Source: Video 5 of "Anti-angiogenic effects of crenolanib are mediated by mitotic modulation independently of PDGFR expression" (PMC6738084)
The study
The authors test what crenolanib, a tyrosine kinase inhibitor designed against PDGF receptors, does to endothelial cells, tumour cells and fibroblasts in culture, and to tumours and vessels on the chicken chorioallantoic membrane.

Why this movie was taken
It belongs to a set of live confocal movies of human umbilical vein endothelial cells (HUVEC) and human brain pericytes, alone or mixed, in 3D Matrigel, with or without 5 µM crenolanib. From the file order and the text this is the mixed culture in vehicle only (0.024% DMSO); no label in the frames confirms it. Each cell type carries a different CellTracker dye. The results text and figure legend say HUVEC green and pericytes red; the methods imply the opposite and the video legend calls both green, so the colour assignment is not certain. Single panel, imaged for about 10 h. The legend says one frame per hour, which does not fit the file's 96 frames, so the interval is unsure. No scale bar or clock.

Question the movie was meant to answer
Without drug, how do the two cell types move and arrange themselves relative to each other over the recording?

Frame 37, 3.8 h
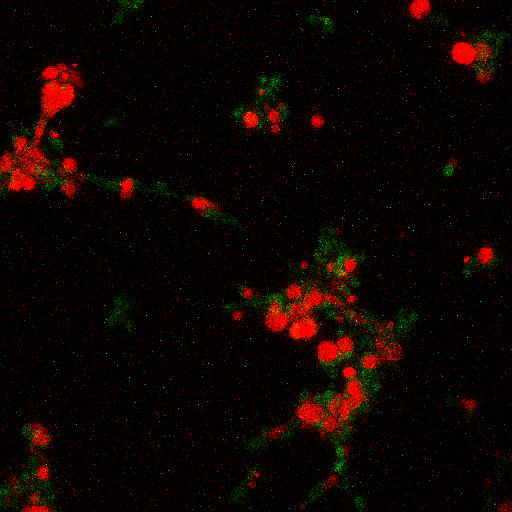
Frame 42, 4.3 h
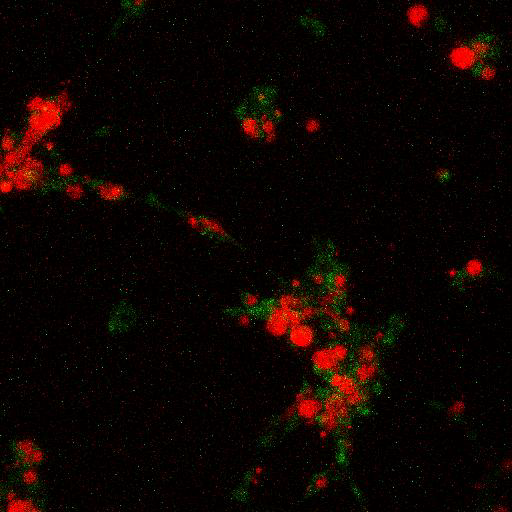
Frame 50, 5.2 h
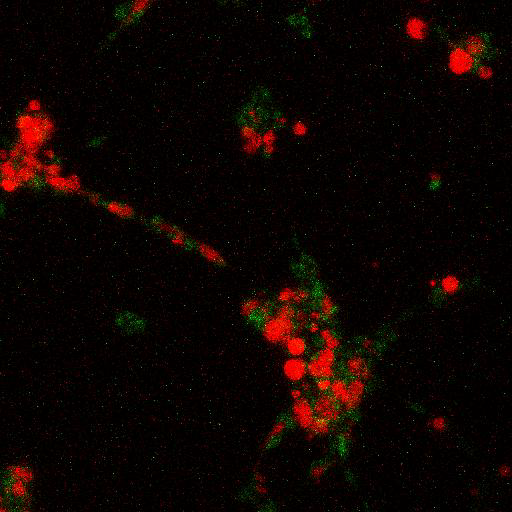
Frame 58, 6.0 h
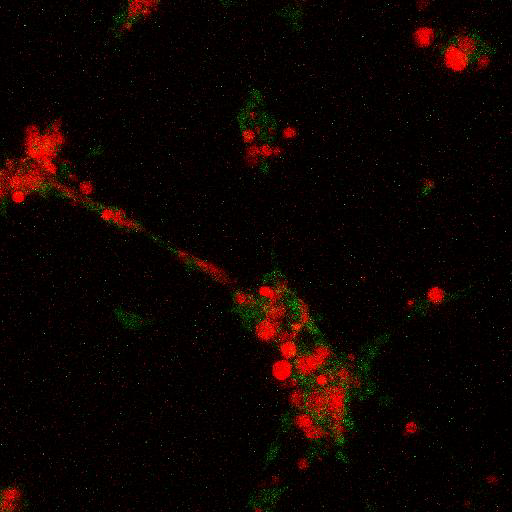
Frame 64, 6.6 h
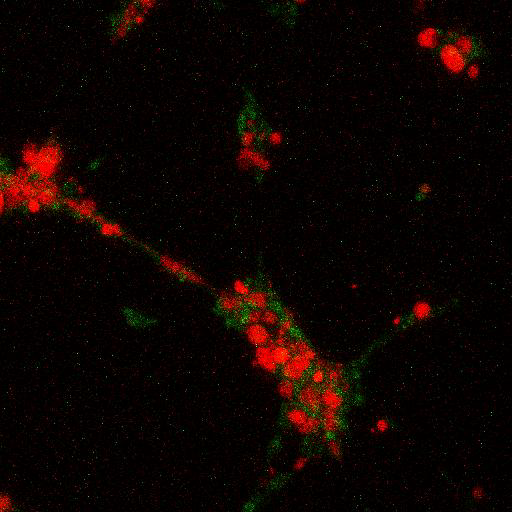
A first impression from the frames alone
The hub stalls and the strand stops lengthening about an hour before visible contact, then the hub reverses toward the network. Seen: the hub moves away from the network until about 4.3 h, nearly stands still until about 5.1 h, then comes back. The strand stops lengthening at about 4.3 h, but its gap to the network closes only near 5.7 h. The upper-middle and upper-right groups keep drifting in the original direction, so stage or bulk drift does not explain the reversal. This weakens the summary idea that joining itself switches the force balance. Inference: hub and network may already be coupled through strained gel or a process too faint to see, or an anchor beyond the field edge may have yielded. Established: contractile cells in fibrous or basement-membrane gels can interact mechanically before touching.

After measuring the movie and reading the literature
Two cell clusters start closing before visible contact
In one film of vessel-lining cells and pericytes on gel, a clump that was moving away from a neighbouring cluster turned back roughly an hour before a cell bridge could be seen, but the film cannot tell whether it was pulled through the gel, let go from behind, or joined by a thread too thin to see.

Not testable here: force, gel strain, what lies left of the field, and depth. There are no beads and the movies are maximum projections. What follows is one event in one movie.

Does the upper-left hub turn back toward the central network before its strand touches it? Yes. Tracking shows the hub moving away at about 2.7 px/frame around frame 30, slowing steadily, and changing sign along the hub-network axis at frame 46 (4.7 h). The strand stops lengthening near frame 42. A faint link is first measurable at frame 53 and the masks join at frames 55-59 by threshold. The lead is 0.7-1.4 h if 96 frames span 10 h.

Three details change the first reading. The stall is the middle of a long deceleration, partly shared by distant groups, which break near frame 37; subtracting them leaves the sign change. Closure rises from 2.0 to 3.5 px/frame at frame 53, as the link appears, so joining still seems to matter. And at frames 46-48 a thin network process and the strand tip already face each other, with 27-39 px still dark.

A bridge as bright as those processes would have been detected at frames 47-50; a fainter thread would not. Slightly raised values at frames 43-46 leave that rival open.

Loose objects give mixed evidence on the gel. One of two, a speck beside the hub, reverses relative to distant groups and follows hub speed (r=0.98), though its horizontal motion turns later. The other shows no reversal after drift subtraction. A distant object also correlates at 0.83, and a lone cell in the HUVEC-only movie hardly moves while two groups close. Gel transmission therefore stays the leading explanation by a small margin. An extension leaving the left edge at frames 22-32 could have towed the hub and then given way out of view.

Reversal repeats in 0 of 5 other movies; closing before contact is seen in 1 of 5, the HUVEC-only vehicle movie. No second vehicle co-culture exists. In the drug co-culture a strand retreats instead, which is one field.

The paper shows this field in Fig. 1e, apart at 5 h and joined at 10 h, without discussing the motion. Endothelial approach before contact through matrix displacement is published (PMC10797481), and matrix recruitment accompanies HUVEC networks on Matrigel (PMC6327038). This is a single example of a known kind with its mechanism open. Beads, a wider field, and cutting the gel or the left extension before contact would decide it.

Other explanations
(1) An off-field anchor at the left yields or contracts out, about 30%. For: an extension leaves the left edge at frames 22-32 while the hub is carried left; deceleration is gradual from frame 31; strand length is flat from 42. Against: the network edge speeds up as well. Not testable: the anchor is out of view. May act together with gel pull.
(2) A process too thin to see already joins strand and network by about 4.7 h, about 20%. For: collinear facing processes at frames 40-48; bottleneck at frames 43-45 of 10.6-11.3 exceeds all 60 null placements (8.6-8.8), and frames 38, 46 and 52 are also nominally high. Against: these values are near the background median of 10, and nothing is resolved at 47-50. Threads of amplitude 6 or less give 10.2-10.9 and could not be told apart.
(3) Active migration of hub, strand cells and small objects without gel transmission, or the red cell body that fuses with the hub (link at frame 34, merged by about 45), about 7%.
(4) Stage or bulk drift alone, about 3%: a field-wide slowing near frame 37 is real, but the sign change persists relative to distant groups and hub and network NW move in opposite directions.

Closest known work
Nearest: PMC10797481 (opened, passages): endothelial cells displace soft fibrous matrix up to 250 um away, extend and migrate toward each other before stable junctions, and speed up before direct contact. Same: approach before contact. Differs: synthetic fibres, patterned cell pairs, microspheres tracked, no pericytes.
PMC6327038 (opened, passages): HUVEC network formation on Matrigel goes with active matrix recruitment; long-range force is proposed to guide contact. Same cell and gel; no pre-contact reversal in passages read.
PMC11118126 (opened, passages): traction-driven directional migration and branch assembly of smooth muscle cells on Matrigel with collagen I.
PMC6478854 (abstract opening only): contracting fibroblasts attract macrophages through collagen deformation.
Left as new: only the single timed event, a mixed HUVEC-pericyte hub reversing before resolved contact, then closing faster.

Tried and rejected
A first bottleneck measure in straightened strand coordinates was discarded because the network mask included the strand itself. Averaging along the nearest-point axis showed no bridge but missed the strand direction; a check showed facing processes. Solo-object breakpoints have a bootstrap spread of about 4 frames and its raw sign changes twice (frames 32, 54), so it is not used for ordering and no longer counted as support. The r=0.98 of the speck is weakened by r=0.83 for a distant object. Null p values in a check can be small for background-level paths (frame 38), so only the injection-calibrated level is used; the injection was at another site. No repeated or spliced frames were seen in frame differences, and saturation was under 0.7 percent.

